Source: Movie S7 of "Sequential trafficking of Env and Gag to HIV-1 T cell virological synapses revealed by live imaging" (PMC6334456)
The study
The authors made an HIV-1 clone whose envelope protein (Env) carries superfolder GFP in place of its V1V2 domain, and use it with fluorescent Gag to film both viral proteins where infected T cells touch uninfected ones (virological synapses).

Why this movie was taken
It is a fast recording of one donor-target pair whose contact was already established. The donor is a Jurkat T cell co-transfected with the Env-GFP and fluorescent Gag clones; the target is an unlabelled primary human CD4 T cell. Dashed outlines and the labels Donor and Target mark the cells in the first frame. Green is Env; red/orange is taken to be Gag-iCherry, as in the main text, although the caption says Gag-iGFP. The view starts as a merge and ends with a frame labelled as Env only; the order of views between is unsure. The white arrowhead was added by the authors in a paused frame. Spinning disk confocal, 7 z steps, sharpest planes shown, 1.2 s per frame, printed clock 0 to 1 min 56.4 s. Scale bar 10 µm.

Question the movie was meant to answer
What do the Gag and Env signals do at and around the donor-target contact over about 2 min?

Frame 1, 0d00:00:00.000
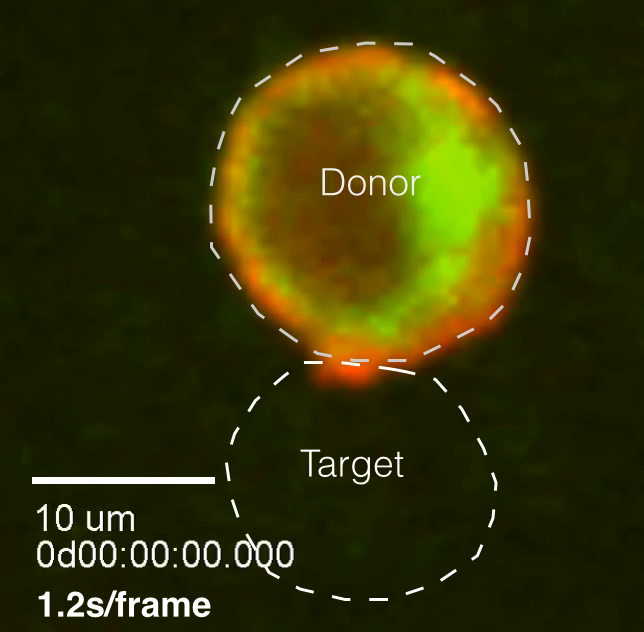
The donor is a Jurkat T cell building HIV-1, and it is already joined to an unlabelled primary CD4 T cell. Gag is made in the cytosol, binds the inner leaflet of the plasma membrane and assembles there into budding particles. Env takes a separate route: it is made in the ER, passes through the Golgi to the surface, and is known from other work to be quickly endocytosed and recycled. In a virological synapse, surface Env engages CD4 on the target, Gag gathers at the contact, and virus can pass across and be taken up by the target. The recording asks how these two proteins behave there over seconds.

Gag now lines the whole donor periphery and is concentrated in a patch at the contact, bulging slightly past the drawn donor border toward the target. This is probably a synaptic button of assembling or budded virus, though one frame cannot show whether any has left the donor. Env is mostly internal: a large pool fills the cytoplasm beside the dim, probable nucleus, consistent with Golgi and recycling compartments, and thinner signal curves round to just behind the contact. The Gag patch itself carries little detectable Env, so a small surface amount could be missed. The target's interior shows no clear viral signal.

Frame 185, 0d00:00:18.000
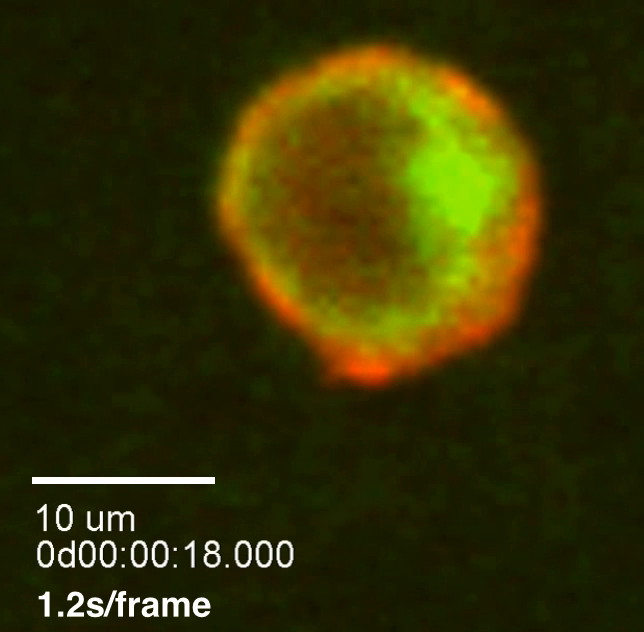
The donor keeps its Gag button docked at the contact through these 18 seconds, with no sign of Gag breaking away or entering the target. The patch moves by roughly a micrometre, partly along with the donor, so it behaves as a structure held at the junction rather than a passing cluster. Its persistence fits Gag anchored in the membrane as a lattice or as tethered virus, though these frames cannot separate the two.

The donor's flank beside the button straightens, so the cell tapers toward the contact. Adhesion pulling against a motile cortex would do this, but actin is unlabelled and a slight roll of the cell is possible.

Env's main pool looks more compact within the first few seconds, and its arm toward the contact fainter. Endosomes may be shifting, but a change of focal plane could look the same. Env still does not visibly build up in the Gag button.

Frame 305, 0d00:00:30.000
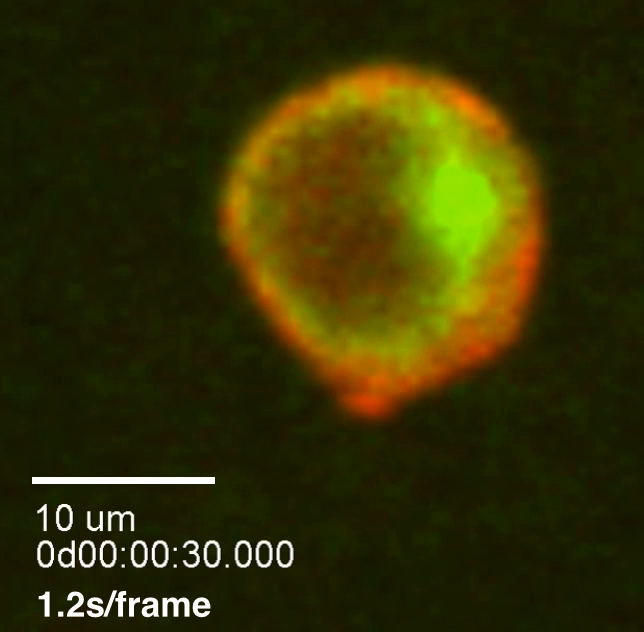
The donor is drawing out toward the target, and its Gag button now sits at the tip of a short projection. The patch that lay broad and flat along the contact becomes a small knob on a narrower base. The button advances steadily by almost 2 µm while the far side of the donor follows by only about 1 µm, so the cell lengthens as well as shifts. This supports the earlier idea of adhesion holding the button, probably with the target tugging on it or the donor cortex pushing out. With the target unlabelled, these cannot be told apart.

The knob remains continuous with the donor's Gag-lined edge, so no transfer is seen. It looks dimmer by the end, but a focus change could explain that as easily as loss of Gag.

Env's main pool travels with the cell body and keeps reshaping from moment to moment, with no sustained movement toward the contact. The button still shows no clear Env enrichment.

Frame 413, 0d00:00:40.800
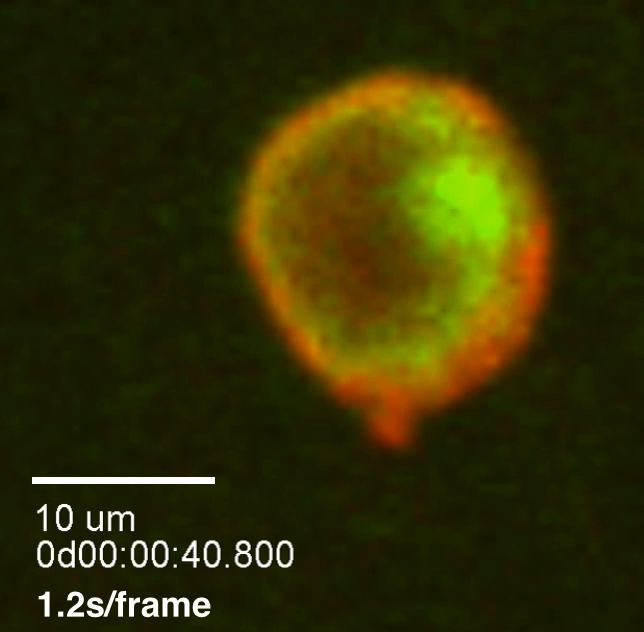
The donor's Gag button is being drawn out further, from a low knob into a short stalk about 2 µm long that points into the region where the target lay. Its tip advances steadily by about 1.5 µm in 10.8 seconds, while the far side of the cell shifts only about 0.4 µm, so the contact site is stretching rather than simply travelling with the donor. That pace, near 0.14 µm/s, is within what is known for crawling T cells. It fits a moving target pulling on adhered donor membrane, but donor actin pushing outward could match it too.

Gag fills the stalk and stays continuous with the donor's edge, so the virus-rich membrane is deforming without visible separation or transfer. The button goes on dimming for the first few seconds as it narrows, then holds level from about 0:34. That fits thinning of the structure, which spreads its signal, better than a continuing loss of Gag.

Env still stops near the stalk's base. Its main pool flickers in shape but stays beside the nucleus, so no bulk delivery to the contact is evident.

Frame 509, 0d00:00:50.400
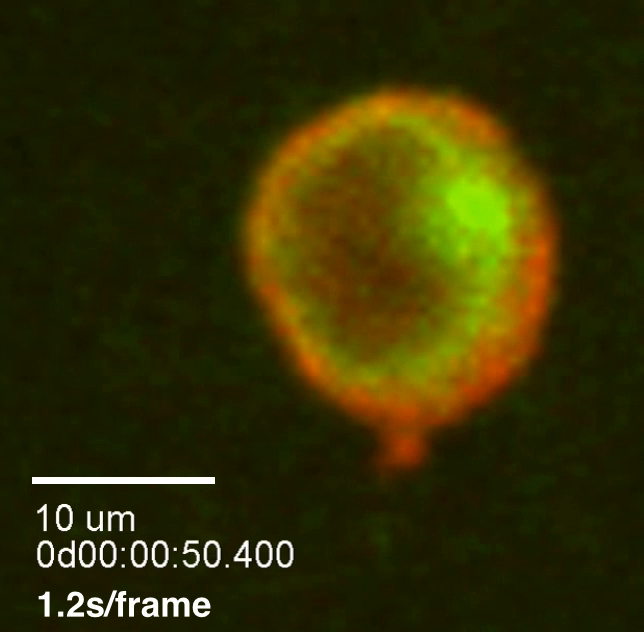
The donor has largely stopped stretching and now moves almost as a unit, its body nearly keeping pace with the Gag stalk. The stalk tip advances a little over 1 µm in 9.6 seconds and the far side of the cell about 1 µm, so overall length barely changes. The tip has not clearly slowed, staying near 0.13 µm/s; what has changed is that the rest of the cell now follows. Tension at the contact is probably now being passed to the whole cortex, hauling the cell along, though the donor could be crawling the same way itself.

The stalk's base narrows and its end broadens slightly into a faint foot. That is what adhered membrane under tension might look like, with Gag held at the attachment site, but the shape is near the resolution limit. Gag still spans the stalk, so no virus has visibly separated.

Env remains beside the nucleus, its bright core fluctuating between frames as it travels with the cell. The stalk shows no clear Env gain, so this movement is not visibly accompanied by bulk Env delivery.

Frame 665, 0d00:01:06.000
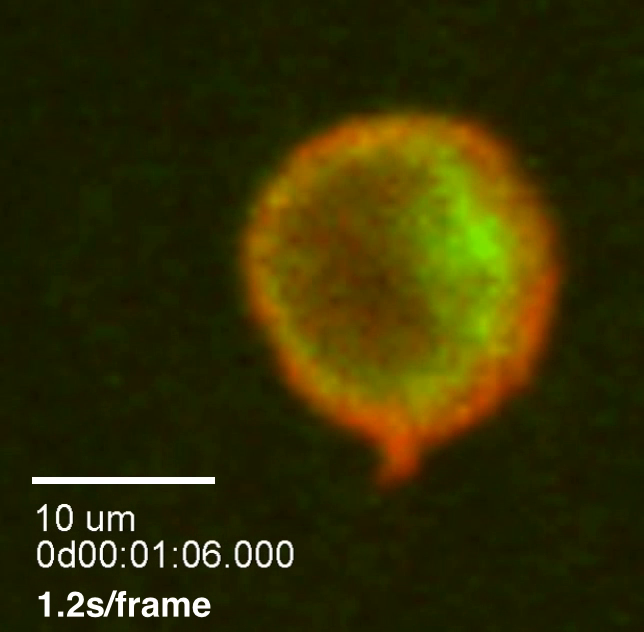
The donor is catching up with its anchored contact. The Gag stalk's tip advances only about 0.8 µm in 15.6 seconds, mostly in the first half, while the far side of the cell follows by about 1.3 µm, so the cell shortens slightly and rounds out. The pull has probably eased, perhaps because the target slowed, and the donor's contractile cortex is taking up the slack, although a roll of the cell could contribute.

In the last few seconds the donor body tapers into the stalk like a funnel and the stalk leans to one side. Force at the attachment may have changed direction. Gag runs unbroken to the tip, so the neck seen earlier has not progressed to scission and no transfer is visible.

Env's compact core persists until about one minute, then dims and becomes a narrower strip along the probable nucleus. Its compartments may be spreading out, but a focal shift could do the same. Env still does not enter the stalk detectably.

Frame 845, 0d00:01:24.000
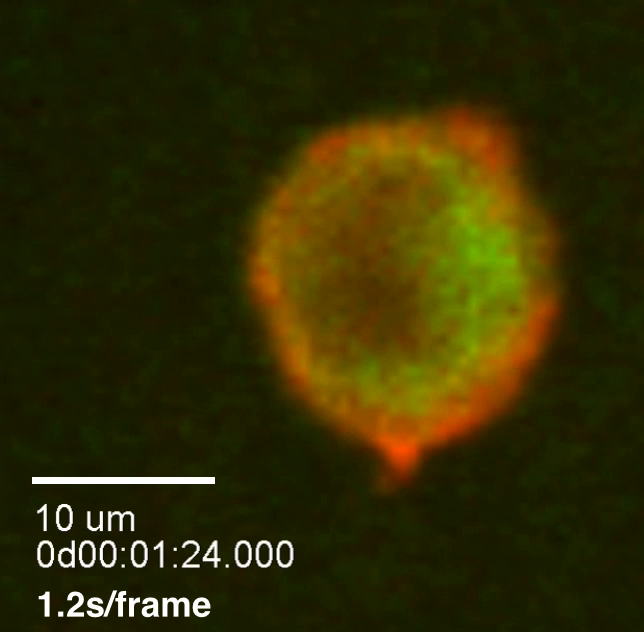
The donor pushes out a new bulge at its rear, roughly opposite the contact, while the Gag stalk stays anchored. That edge becomes angular by about 1:12 to 1:14, then swells into a rounded, Gag-lined lobe roughly 3 µm wide by 1:20 and persists. Its speed and lack of detectable Env fit a bleb, in which cortical contraction drives cytosol against weakly attached membrane and leaves organelles behind. An actin-driven ruffle is also possible. Either way, the donor's own cortex is probably active, so the target need not be doing all the pulling.

The stalk tip moves only a few tenths of a micrometre, while the stalk shortens into a broader-based cone. Gag builds up at the cone's base, which brightens by about a quarter while the rest of the donor's rim dims slightly and the tip fades. Gag may be gathering there, or membrane folding up as the stalk shortens, though a shift of focus could add to it. No separate Gag particle or transfer is visible.

Env's bright core fades into a broader, weaker pool extending toward the contact side. This could be spreading compartments, cell rotation, refocusing or bleaching; Env still shows no clear entry into the stalk.

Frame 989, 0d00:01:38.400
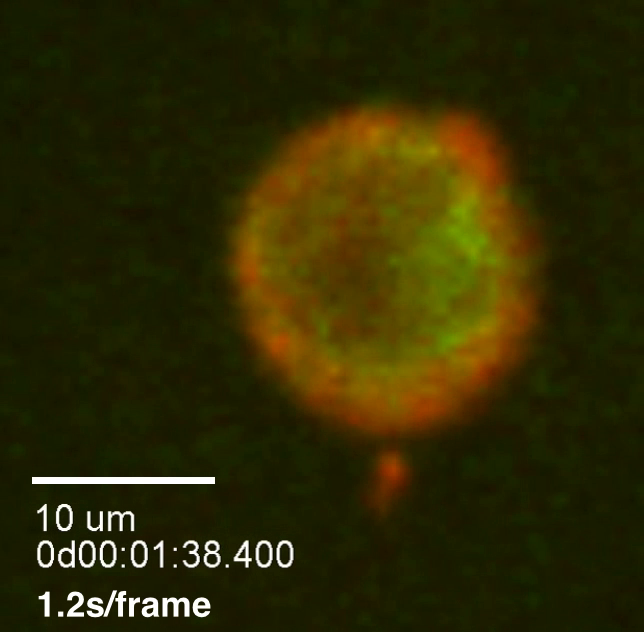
The donor appears to lose its anchored Gag structure: between 1:36.0 and 1:38.4 the stalk separates from the cell, leaving a gap of about 1 µm. Until then a tapered, Gag-filled base joined donor and stalk, and the tip and the donor's far side had crept forward together with little change in overall length. Gag in the neck first thins at 1:37.2, and by 1:38.4 little is left there. The bright part of the Gag body jumps about 1 µm outward, its far tip about half as much, while the donor's contact edge rounds up and the cell recoils by roughly half a micrometre. Opposite movements in about two seconds suggest that stored tension was released when the neck broke. A Gag-poor tether or a link outside this focal plane could still join them, especially as the donor's edge looks softer.

The elongated fragment is probably pinched-off membrane with assembling or budded virus. Because the target is unlabelled, its surface, its interior and the intercellular space cannot be told apart.

Env remains beside the probable nucleus and is not clearly detectable in the fragment; undetectable surface Env could still mediate adhesion. The rear lobe is largest near 1:30 and has begun to sink back as the stalk breaks.

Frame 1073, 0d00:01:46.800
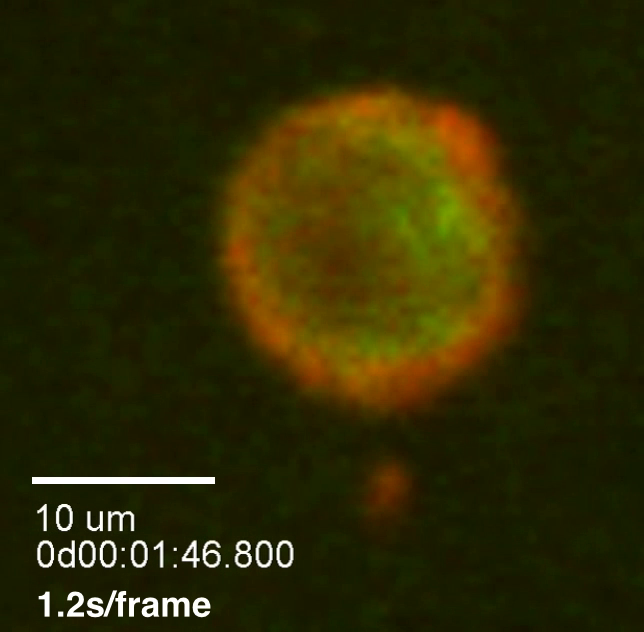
The donor is now withdrawing from the Gag structure it left behind, which strengthens the case for a real break. The gap widens from about 1 µm to about 3 µm in 8.4 seconds, mainly because the whole donor backs away by just over 1 µm, fastest in the first half. The Gag body moves less than 1 µm, in the opposite direction, so any surviving Gag-poor tether is not dragging it along.

A free body this small would be expected to jitter widely in fluid. Its modest drift therefore suggests it is held, probably on or in the target, though uptake cannot be judged. The fragment dims steadily, by about a third at its brightest point, and grows broader, while its total Gag signal changes little. Relaxation of stretched membrane could do this, as could tilting or loss of focus; release of much of its Gag would not.

The donor's former contact edge is smoothly rounded and still lined with Gag, with no new button. Env stays beside the probable nucleus and is not detectable in the fragment. The rear lobe goes on shrinking, as a bleb does when its cortex rebuilds and contracts.

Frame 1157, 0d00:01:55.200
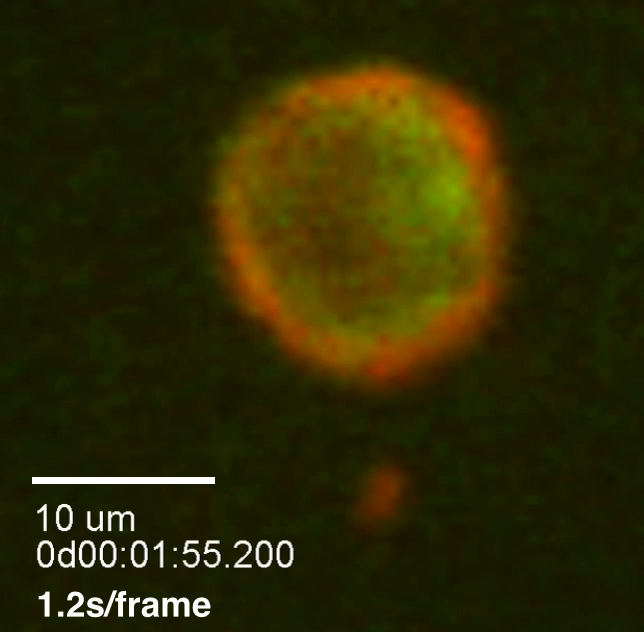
The donor keeps backing away from the Gag body it shed. All of its edges shift the same way, the whole cell moving by just over 1 µm at a fairly steady pace of about 0.15 µm/s, so this is now migration or drift rather than elastic recoil. The gap grows to about 4.7 µm, while the Gag body moves less than 0.5 µm. That further supports a completed break with the fragment held elsewhere, probably by the target. At roughly 3 by 2 µm, blur included, it far exceeds one virion (about 0.1 µm), so it is probably a virus cluster or virus-studded membrane. It no longer dims, so its earlier fading was probably spreading, tilt or focus rather than progressive loss of Gag.

What remains of the donor's rear lobe sinks back until it is only a thick Gag-rich stretch of the cell edge. That fits a bleb being retracted as actin and myosin rebuild beneath it, though rotation is possible. The donor also narrows slightly toward its former contact, without a visible tether.

Env stays beside the probable nucleus, undetectable in the fragment.

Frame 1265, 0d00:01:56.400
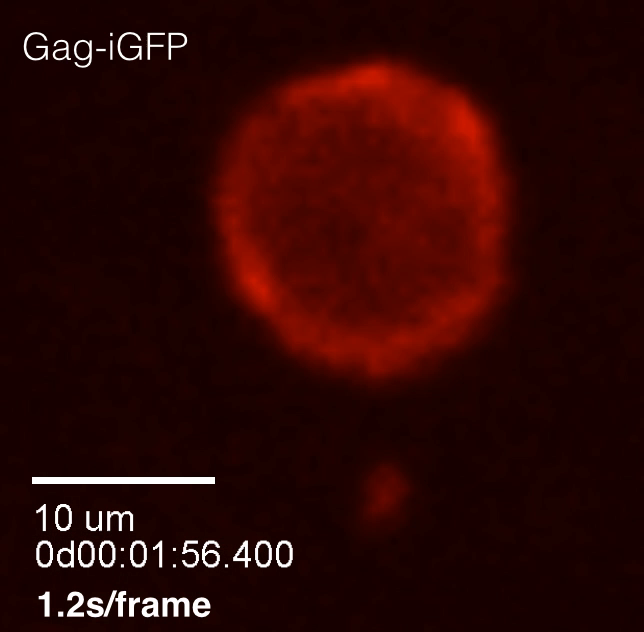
The donor and the Gag body it shed stay apart, with no real change over the last 1.2 seconds before the recording stops on this moment. The view then shows Gag alone. Its on-screen label, Gag-iGFP, is probably a slip for Gag-iCherry, because the pattern matches the Gag seen in the merge.

Gag by itself confirms that the fragment carries Gag, and no Gag-filled thread crosses the gap of nearly 5 µm, although a Gag-poor tether would not show. On the donor, Gag forms a continuous but uneven rim, strongest at the former rear lobe, along the adjoining rear edge and on one flank. The old contact edge has no comparable patch, so the button has not visibly re-formed. The dim, fairly even signal inside probably combines Gag still in the cytosol with blur from membrane above and below. Gag at the membrane could supply new assembly sites, but none is visibly forming here.

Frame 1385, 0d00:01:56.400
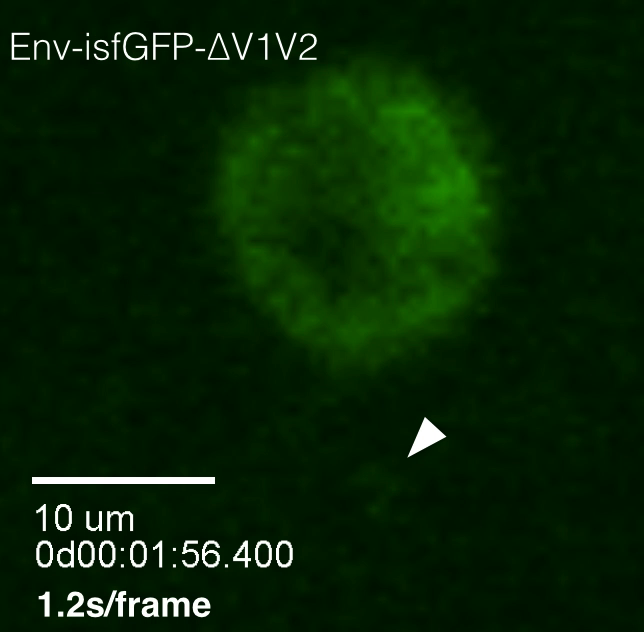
No time passes here; the view switches to Env alone at the same moment. The body shed by the donor gives a faint Env signal where the Gag body sits and the authors' arrowhead points. It is only about a quarter brighter than the background, but no empty area of the same size and shape matches it, so random noise is an unlikely cause. Earlier notes called Env undetectable there, which should be softened to very low. A slight leak of Gag's signal cannot be excluded: the same fraction leaking from the donor's rim would be hidden by the Env already there.

So little Env is plausible for viral material, since other work finds only about 7 to 14 Env trimers per virion (PMC9415270) against roughly 2,000 Gag molecules (PMC8540168). Even that few could bind CD4 and hold the body on the target, though this is not shown.

Most of the donor's Env remains inside, in a broad pool to one side of the dark, probable nucleus and weaker cytoplasmic signal around it. Env has no sharp surface rim or build-up at the old contact edge, which fits separate trafficking, with Env largely retained in internal compartments while Gag lines the membrane.

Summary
In this virological synapse, Gag lines the donor's plasma membrane, where it can assemble into virus, while Env is held mostly in internal compartments beside the probable nucleus. From 0:00 to 0:18 a Gag button stays docked at the contact. By 0:41 it has been drawn into a stalk about 2 µm long, probably because adhesion to a moving target, or donor cortical activity, stretches the membrane. From about 0:50 to 1:06 the cell body catches up with its anchored stalk. A Gag-lined, bleb-like lobe swells at the donor's rear by 1:20, suggesting active cortical contraction, while Gag brightens at the stalk's base. Between 1:36.0 and 1:38.4 the stalk appears to break: the Gag body and the donor move in opposite directions, as expected from released tension. The donor then backs away until the gap reaches nearly 5 µm at 1:56.4. The shed body drifts only about 1 µm after the break, so the target probably holds it. Env never visibly accumulates at the contact.

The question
Gag stays concentrated at the contact, stretches into a stalk, then separates from the donor (1:36.0 to 1:38.4) and remains behind as a discrete body (1:46.8 to 1:56.4). Env shows no bulk movement into the button or stalk. The final Env-only view shows a faint signal in the shed body, at the arrowhead. The movie answers the question partly. Gag's behaviour and separation from the donor are clear, apart from a possible Gag-poor tether. The Env signal in the shed body stands above the background noise, but a small leak from the Gag signal could produce it. Transfer into the target is not shown, since the unlabelled target's boundary is not followed after the opening frames.

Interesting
1. The shed body, about 3 by 2 µm with blur, is far larger than a virion. It could be a virus cluster or a torn-off piece of donor membrane, meaning that force helps transfer. I am fairly sure it separates, but unsure what it is. Donor and target membrane dyes, with correlative electron microscopy, would test this; inhibiting ESCRT or myosin II would separate viral budding from mechanical tearing.

2. The donor's rear lobe is rounded about 16 seconds before the break, is largest near 1:30, and shrinks through the break and after it. Raised contractility could drive both the bleb and the pull on the stalk, although one cell shows only coincidence. Imaging labelled actin and myosin, with and without blebbistatin, across many pairs would test the link.

3. The donor's compact Env pool becomes dimmer and broader. Env also fades gradually across the whole section, by about half by 1:38, including on the flank far from the pool, then levels off; Gag fades too and the cell edge blurs. Bleaching and a drifting focal plane therefore explain much of the change, and confidence that compartments disperse is low. Summing Env through full z-stacks, with a Golgi or recycling marker and bleaching controls, would distinguish these.

